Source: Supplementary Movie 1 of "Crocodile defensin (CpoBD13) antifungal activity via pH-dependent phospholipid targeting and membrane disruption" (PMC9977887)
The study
The authors made CpoBD13, a small cationic host defence peptide of the saltwater crocodile, as a recombinant protein and tested what it does to the pathogenic yeast Candida albicans, to human cells and to lipids.

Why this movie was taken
It is part of the basic description of the peptide on live fungal cells. C. albicans ATCC 10231 cells, in half-strength potato dextrose broth on poly-L-lysine-coated glass at 30 °C, were treated with 20 µM CpoBD13 conjugated to the fluorophore BODIPY immediately before confocal imaging (63× oil objective). Green is the labelled peptide; grey appears to be the transmitted-light image of the cells. No dye for dead or permeabilised cells is mentioned for this movie. Single panel. The printed clock runs from 2 to 30 min; about 15 distinct frames suggest one every 2 min (inferred). Scale bar 10 µm. White arrows were added by the authors at selected cell-to-cell contact points.

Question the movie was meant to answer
Where is the labelled peptide found on or around the yeast cells, and does this change over time?

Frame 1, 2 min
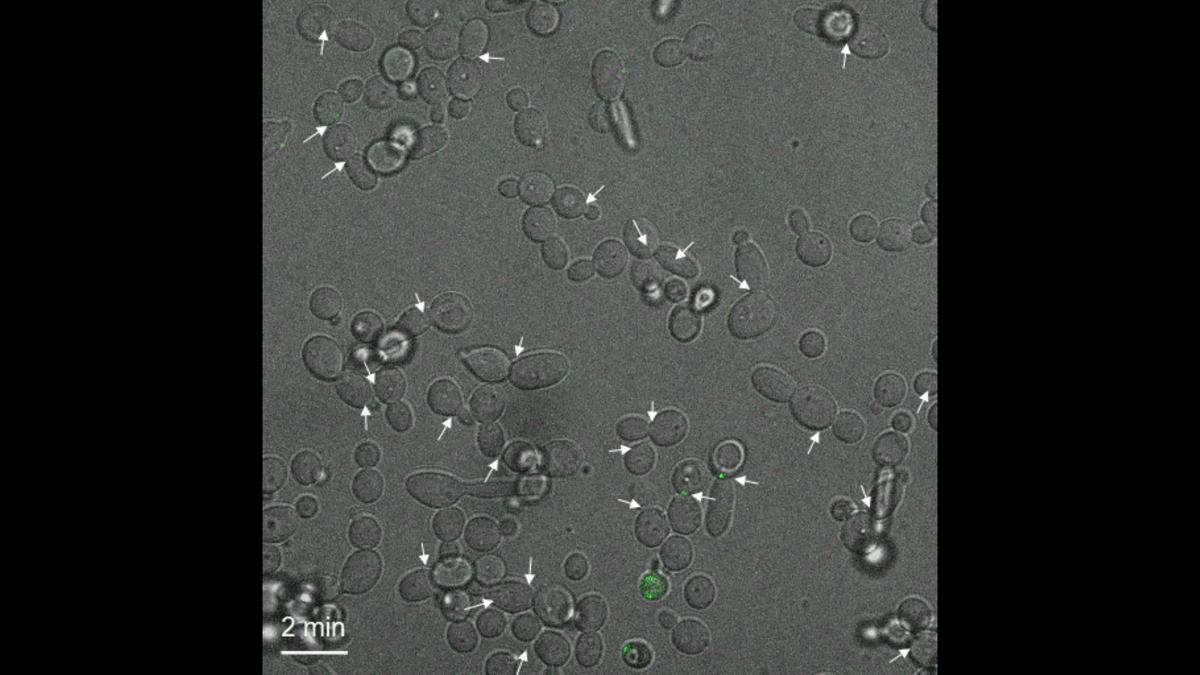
These *Candida albicans* cells are growing mainly as budding yeast: ovoid mothers carry small buds or remain joined to daughters in short chains, and one cell has a long extension, perhaps an early filament. Each is enclosed by a wall of chitin and β-glucan beneath a mannoprotein coat, whose phosphate groups help make the surface negative. Inside lies the plasma membrane, with ergosterol and anionic lipids, some concentrated on its inner face. A cationic defensin such as CpoBD13 should be drawn to this surface, but must cross the wall to reach the membrane. Defensins in other systems can bind membrane lipids and permeabilise cells; the labelled peptide will show where it gathers here, though not by itself whether a cell has died.

At 2 min most cells have little detectable peptide on their outlines or inside, so binding is still sparse or below detection. Small peptide foci already sit at a few cell-to-cell contacts, while most arrowed junctions remain dark. Junctions may trap peptide or expose different wall material, such as that around bud scars. Two cells differ: one holds granular peptide across its whole profile, the other mainly a patch to one side. They were probably damaged or unusually permeable beforehand, although rapid uptake is possible.

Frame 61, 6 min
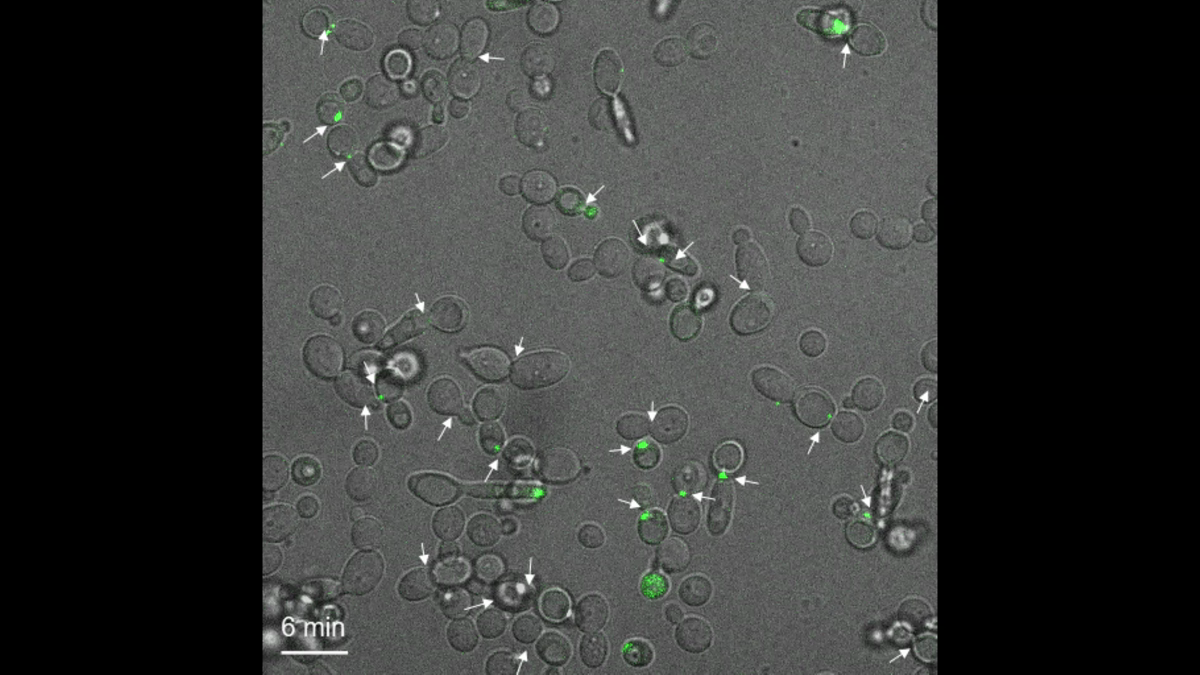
CpoBD13 is now accumulating quickly but locally. Foci present at 2 min have grown, and new ones appear at many bud-neck or cell-to-cell contacts, some by 4 min and more by 6 min, while several arrowed junctions remain dark. Such staggered, site-by-site loading suggests local entry points rather than even coating. Remodelled wall or exposed membrane at division sites may admit peptide, and binding to anionic lipids could then hold it there.

Cells with foci also change inside within the same 2-min step: their outline tightens, the cytoplasm looks darker and coarser, and a smooth round body becomes distinct within it. This is probably the vacuole, although a protoplast pulled off the wall could look similar. In *C. albicans* treated with another cationic peptide, histatin 5, peptide entry from one site came with vacuole expansion and loss of cell volume (PMC2568956). The long extension's far end became strongly labelled only between 4 and 6 min, perhaps at its growing tip, although another cell overlaps there; its nearly unlabelled cell body developed a large smooth body in the same step, so the whole cell is affected. The two cells labelled at the outset keep their form but go on gaining peptide, so even they were not saturated.

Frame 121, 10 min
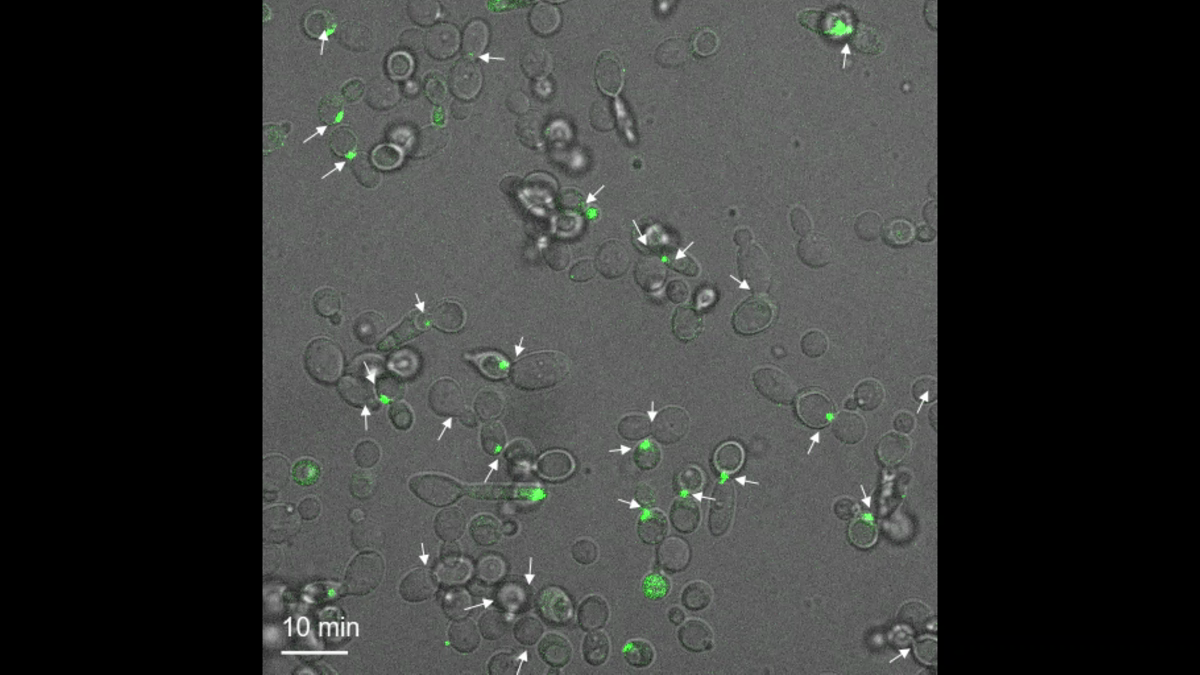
CpoBD13 is now breaching cells one by one, and the junction foci look increasingly like entry sites. The clearest case is the pear-shaped cell joined to a larger ovoid one. It was unlabelled at 6 min; by 8 min peptide sits just inside its junction-facing end, and the cell has become narrower, with a strongly refractile edge around a dark oval interior; by 10 min the patch is larger. Its partner keeps its size and stays almost unlabelled, so the two probably no longer share cytoplasm. Shrinkage within one 2-min step, beside an unchanged neighbour, points to water and solute loss rather than tilt or focus. The brighter edge fits contents that are now denser, so this cell has not yet emptied.

Focus and internal change cannot always be ordered at this frame interval. At one arrowed pair the focus is there from 2 min and the lower cell forms a smooth round body in a darkened cytoplasm only by 8 min, but in a small ovoid cell elsewhere the round body shows at 4 min and its focus at 6 min. Where weak peptide enters such cells, it outlines the round body and leaves its centre dark, as expected if peptide has reached the cytoplasm but not the vacuole. A few cells take up granular signal without an obvious contact focus, and several arrowed junctions remain dark.

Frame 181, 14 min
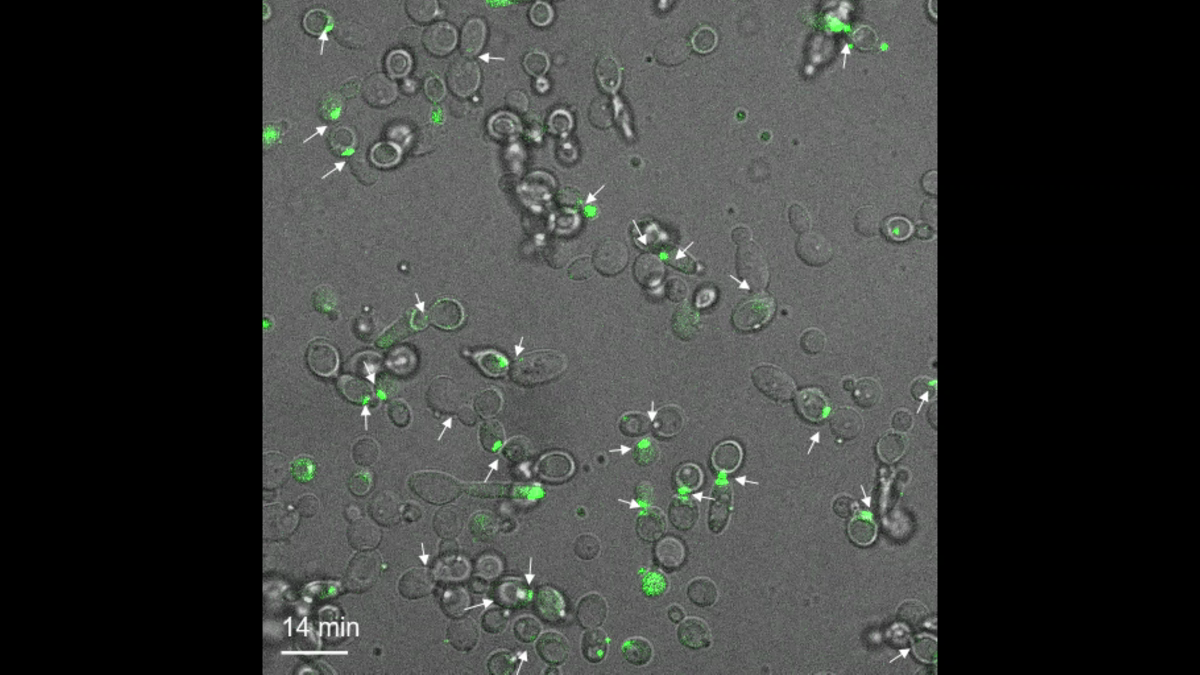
Peptide entry is now spreading to more cells, and damage within a cell looks stepwise rather than a single collapse. In the chain of three, the middle cell had shown its focus and a large smooth round body since 6 min while its outer outline stayed nearly full; between 10 and 14 min it shrinks markedly, its contents coarsen and the patch grows, while its joined neighbour beside the focus stays nearly unlabelled. An ovoid cell at another arrowed contact gains a focus, a tighter outline and a distinct round body together by 12 min. This fits a local membrane breach, water and solute loss, then more peptide entering to bind internal anionic material, though no leakage marker confirms it.

Some previously dark arrowed contacts now carry peptide, so sites differ in timing. A few foci instead sit at a pole away from the visible junction, in one cell directly opposite it by 14 min, so entry is not confined to contacts. Two joined cells gain an almost continuous rim, probably peptide along the wall, the membrane or a thin layer of cytoplasm. One large cell shrinks by 12 min and gains a bright, refractile rim without a visible focus. A few labelled particles also appear in open medium by 14 min, perhaps released cell material carrying peptide or precipitate. Many smooth cells remain unlabelled.

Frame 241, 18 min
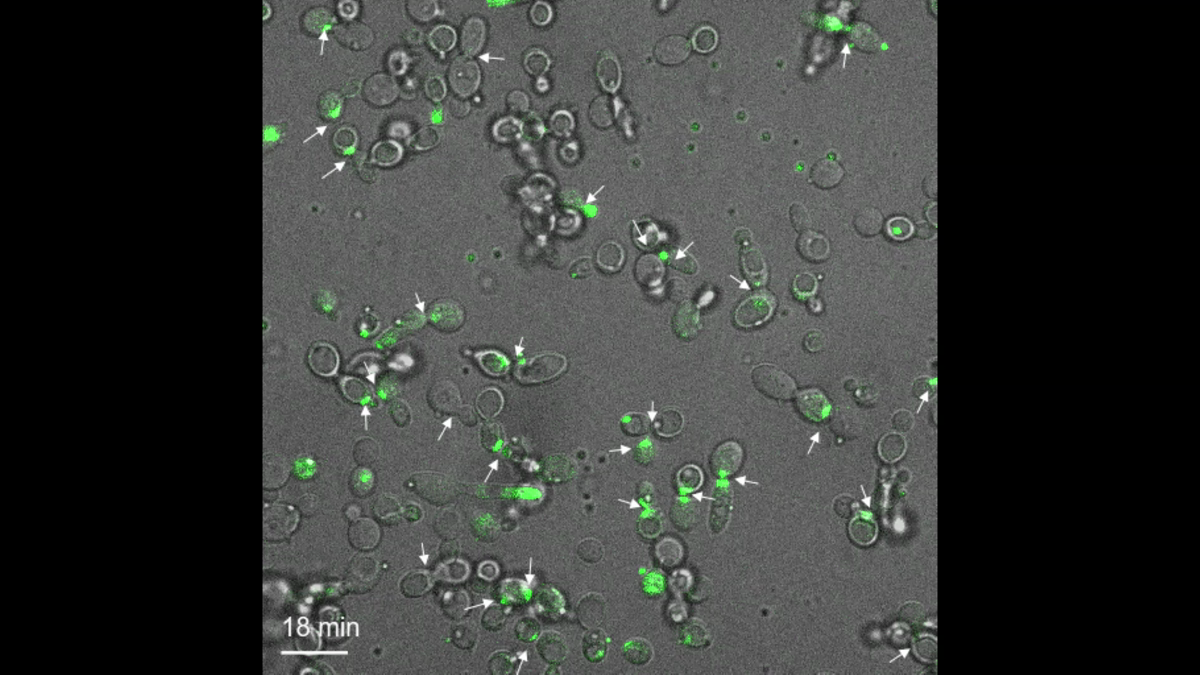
The cells joined to already breached partners are now affected in turn, each on its own schedule. The large partner of the pear-shaped cell, full-sized while its neighbour shrank around 8 min, had coarser contents by 12 min and a tiny junction focus at 14 min; by 16 min the focus is larger, and the cell has shrunk and gained a bright, refractile rim. Separate membranes, probably sealed off by a septum, would explain the delay.

Other cells pass to a later step: they lose that bright rim and fill with granular CpoBD13 within a few minutes, including the rounded cell of the rim-labelled pair, between 16 and 18 min. In the lower cell of one arrowed pair, peptide had outlined a smooth round body until 16 min; by 18 min the body is gone and granules occupy its place. With histatin 5, breached *C. albicans* cells kept vacuoles that excluded the peptide, and some vacuoles later collapsed (PMC2568956). The same could be happening here, with loss of remaining cytosol as an alternative.

A visible focus does not always come first: one elongated cell had shrunk by 16 min, before its junction focus was obvious at 18 min. Another dulled by 16 min and filled by 18 min without a clear contact focus. Small, dim or out-of-plane entry sites remain possible. Labelled particles in the medium are more frequent, and many smooth cells are still unlabelled.

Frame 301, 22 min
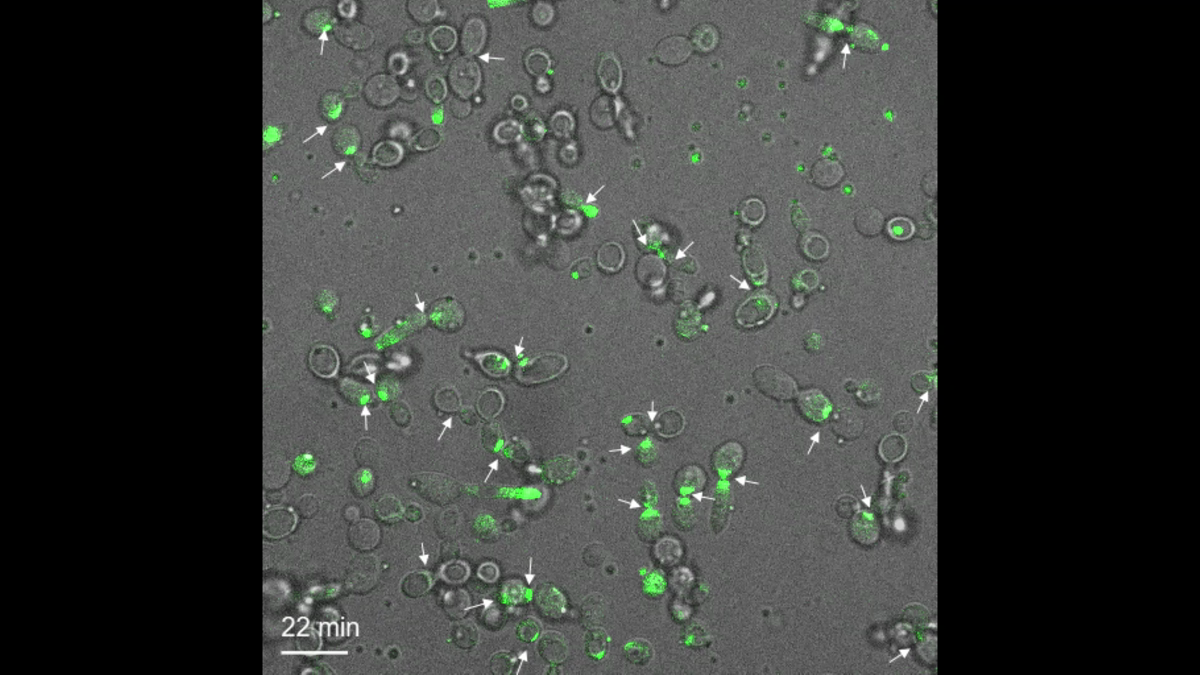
Five cells that had stayed refractile beside a junction focus now pass the second step together. They were not intact while they waited: by 18 min they had already tightened around a smooth round body that largely excluded CpoBD13, one of them since 6 min and another since 8 min. By 20 min all five had lost the bright rim and the round body and carried granular peptide where its centre had been, and by 22 min none had recovered. Focus dipped at 20 min, but cells that had not filled regained their rims by 22 min, so the lasting loss points to a real change. Rupture of the vacuole, if that is the round body, or escape of the remaining cytosol would explain it.

Their junction foci stay the brightest spots, so peptide probably keeps loading there while a weaker fraction spreads and binds internal membranes or other anionic material. In two pairs, separate foci face each other across a dark gap, which fits a septum with each cell breached on its own side.

Exceptions remain: one rounded daughter filled faintly without a clear contact focus, and the shrunken partner of the pear-shaped cell has kept its refractile rim beside a labelled junction. Many cells are still unlabelled.

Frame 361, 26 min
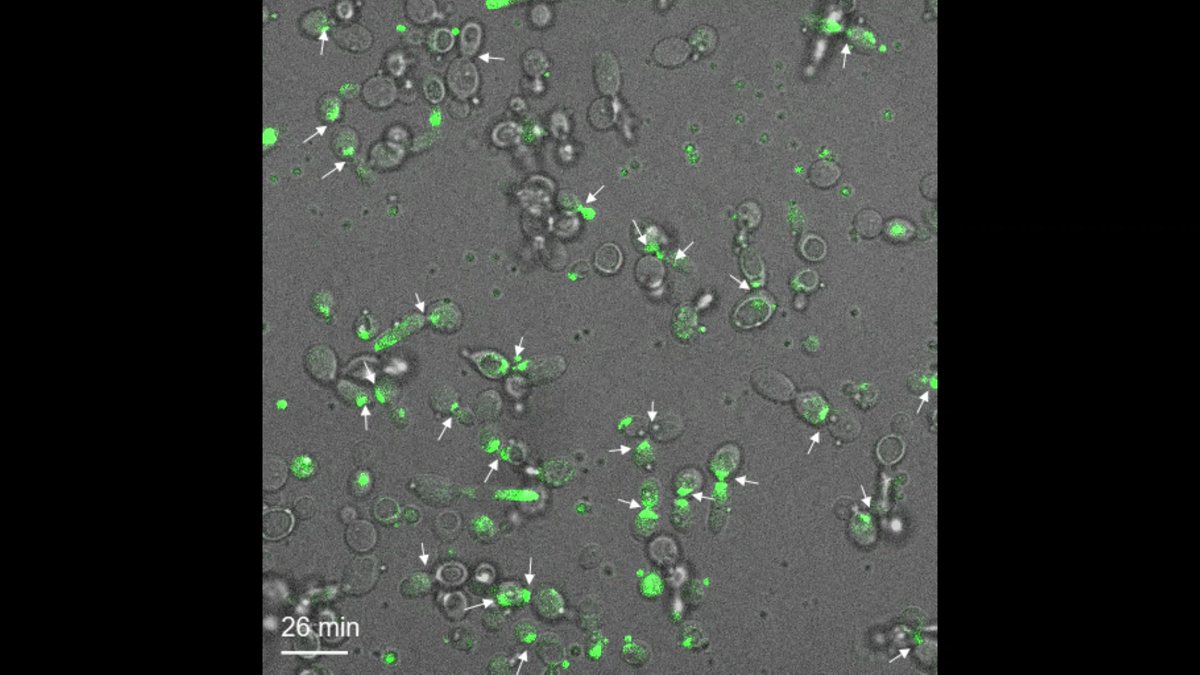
More of the shrunken, refractile cells now lose their rims, and several do so with little CpoBD13 detectable inside. The elongated partner of the pear-shaped cell shrank at 16 min but stayed refractile until 24 min and dulled only by 26 min, so about 10 min separate its first visible injury from its last. At another arrowed contact, the small bud carries weak peptide by 22 min and more by 24 min; its rounded neighbour has already shrunk around a smooth round body by 22 min, then dulls and fills by 26 min, with a focus at their junction.

Other cells follow the same two steps without an obvious focus of their own. A large cell that shrank and brightened at 12 min, and a round one that did so by 16 min, are both dull by 24 min and carry only faint, diffuse signal. Nearby cells keep their rims, which argues against a general focus shift. Low-level or out-of-plane peptide binding probably injures the membrane there, or water and ions may leave through damage shared with a joined partner. Faint filling after the rim is lost suggests that bulk peptide uptake is a consequence of the final breakdown, or a late accompaniment, rather than what is needed to start it.

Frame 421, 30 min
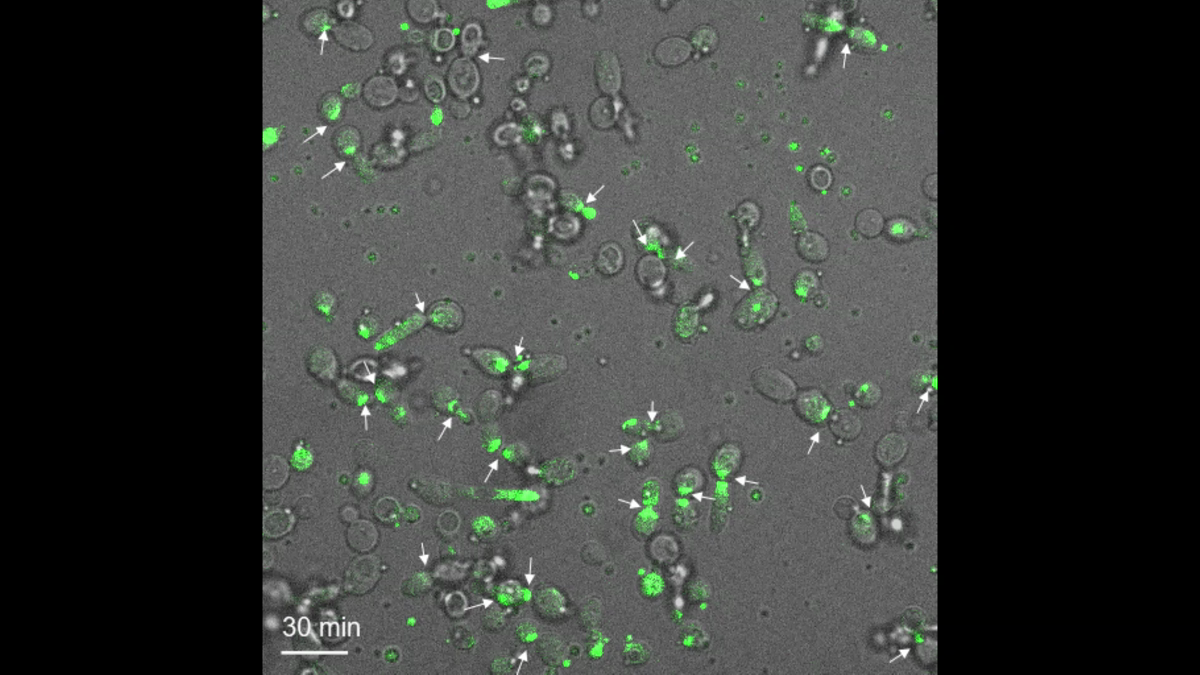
CpoBD13-treated cells are still reaching the final breakdown, and rim loss in each takes about one 2-min step after a long wait in the shrunken state. The large ovoid cell has held a distinct smooth round body since about 6–10 min and its elongated partner since 16 min; both are refractile beside an arrowed focus at 26 min, lose their rims by 28 min and hold granular peptide, with a bright internal spot in the larger cell. The pear-shaped cell, shrunken since 8 min, keeps its rim until 28 min, then loses it by 30 min as its junction-side patch enlarges. This fits an early breach followed by a slow, variable wait until an internal compartment or the remaining membrane barrier gives way.

Older patches remain polarised rather than evening out, so much of the peptide is probably bound, perhaps to anionic lipids or aggregated contents. An ovoid cell at another arrowed contact dulls with little peptide inside. A single cell, smooth and about 4.6 µm across at 26 min, is only about 3.4 µm across by 28 min, with a newly bright rim around a round interior: it is entering the first step, not recovering. A bright rim therefore marks a shrunken cell here, whereas low contrast can mean either an intact cell or one that has broken down. At 30 min some cells and arrowed contacts remain unlabelled.

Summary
CpoBD13, a cationic peptide drawn to anionic surfaces, entered these *Candida albicans* cells locally and one by one. At 2 min most cells were unlabelled, apart from two probably damaged cells and a few contact foci. By 6–10 min foci had grown at many bud necks and cell contacts. Injury then came in two steps. First, within about one 2-min step, a cell shrank, its contents coarsened, its rim often became brightly refractile, and a smooth round body, probably the vacuole, stood out and largely excluded peptide. Second, after a wait of a few minutes to about 20 min, the rim and body were lost within another 2-min step and granular peptide occupied the interior, though some cells stayed faint; five cells with junction foci did this together by 20 min, and others were still doing so at 26–30 min. Junction patches usually stayed brightest, probably through binding to internal anionic lipids or aggregated contents. Focus often preceded or accompanied shrinkage, but not always. Some cells remained unlabelled at 30 min. Membrane failure and the vacuole's identity are inferred, since no leakage, death or vacuole marker was present.

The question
CpoBD13 is found mainly as bright foci at cell-to-cell contacts and bud necks, then also as granular signal inside cells, with occasional rim labelling and a few foci at free poles. This changes over time: sparse foci at 2 min, many by 10 min, peptide around a dark round body in some shrunken cells from about 8 min, spreading interior signal at 16–22 min, and patches plus filled cells at 30 min. The movie answers location and timing clearly at cell scale. It answers only partly where the peptide sits within a junction: wall, septum, plasma membrane and nearby cytoplasm cannot be separated without markers. The arrows favour contacts, and some cells load at a free pole or fill without a visible focus, so contacts are not the only possible entry route.

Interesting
1. Joined cells are injured separately and in two steps: the pear-shaped cell shrank by 8 min and lost its rim by 30 min, its large partner at 16 and 26 min. The order is clear, its cause less so. With histatin 5, local entry, vacuole expansion and volume loss came first and some vacuoles collapsed later (PMC2568956), which resembles this. Test with a vacuole-membrane marker, cytoplasmic GFP, a chitin stain and a leakage dye.

2. The long extension's far end labelled by 6 min, and in the same step the cell body behind it developed a large smooth body although it carried little peptide; that body vanished by 16 min and the cell body labelled only weakly. Injury therefore seems to reach further than visible peptide, perhaps through ion and water loss in shared cytoplasm. An overlapping cell makes entry at the tip tentative. Test on induced hyphae with septum, vacuole and membrane markers.

3. Small labelled particles appear between cells by 14 min and are more numerous by 30 min, alongside unlabelled ones. They could be peptide bound to released lipid or cell contents, or peptide precipitating in the medium. Their appearance is clear, their origin uncertain. Test with cell-free medium, prelabelled membranes and unconjugated BODIPY.

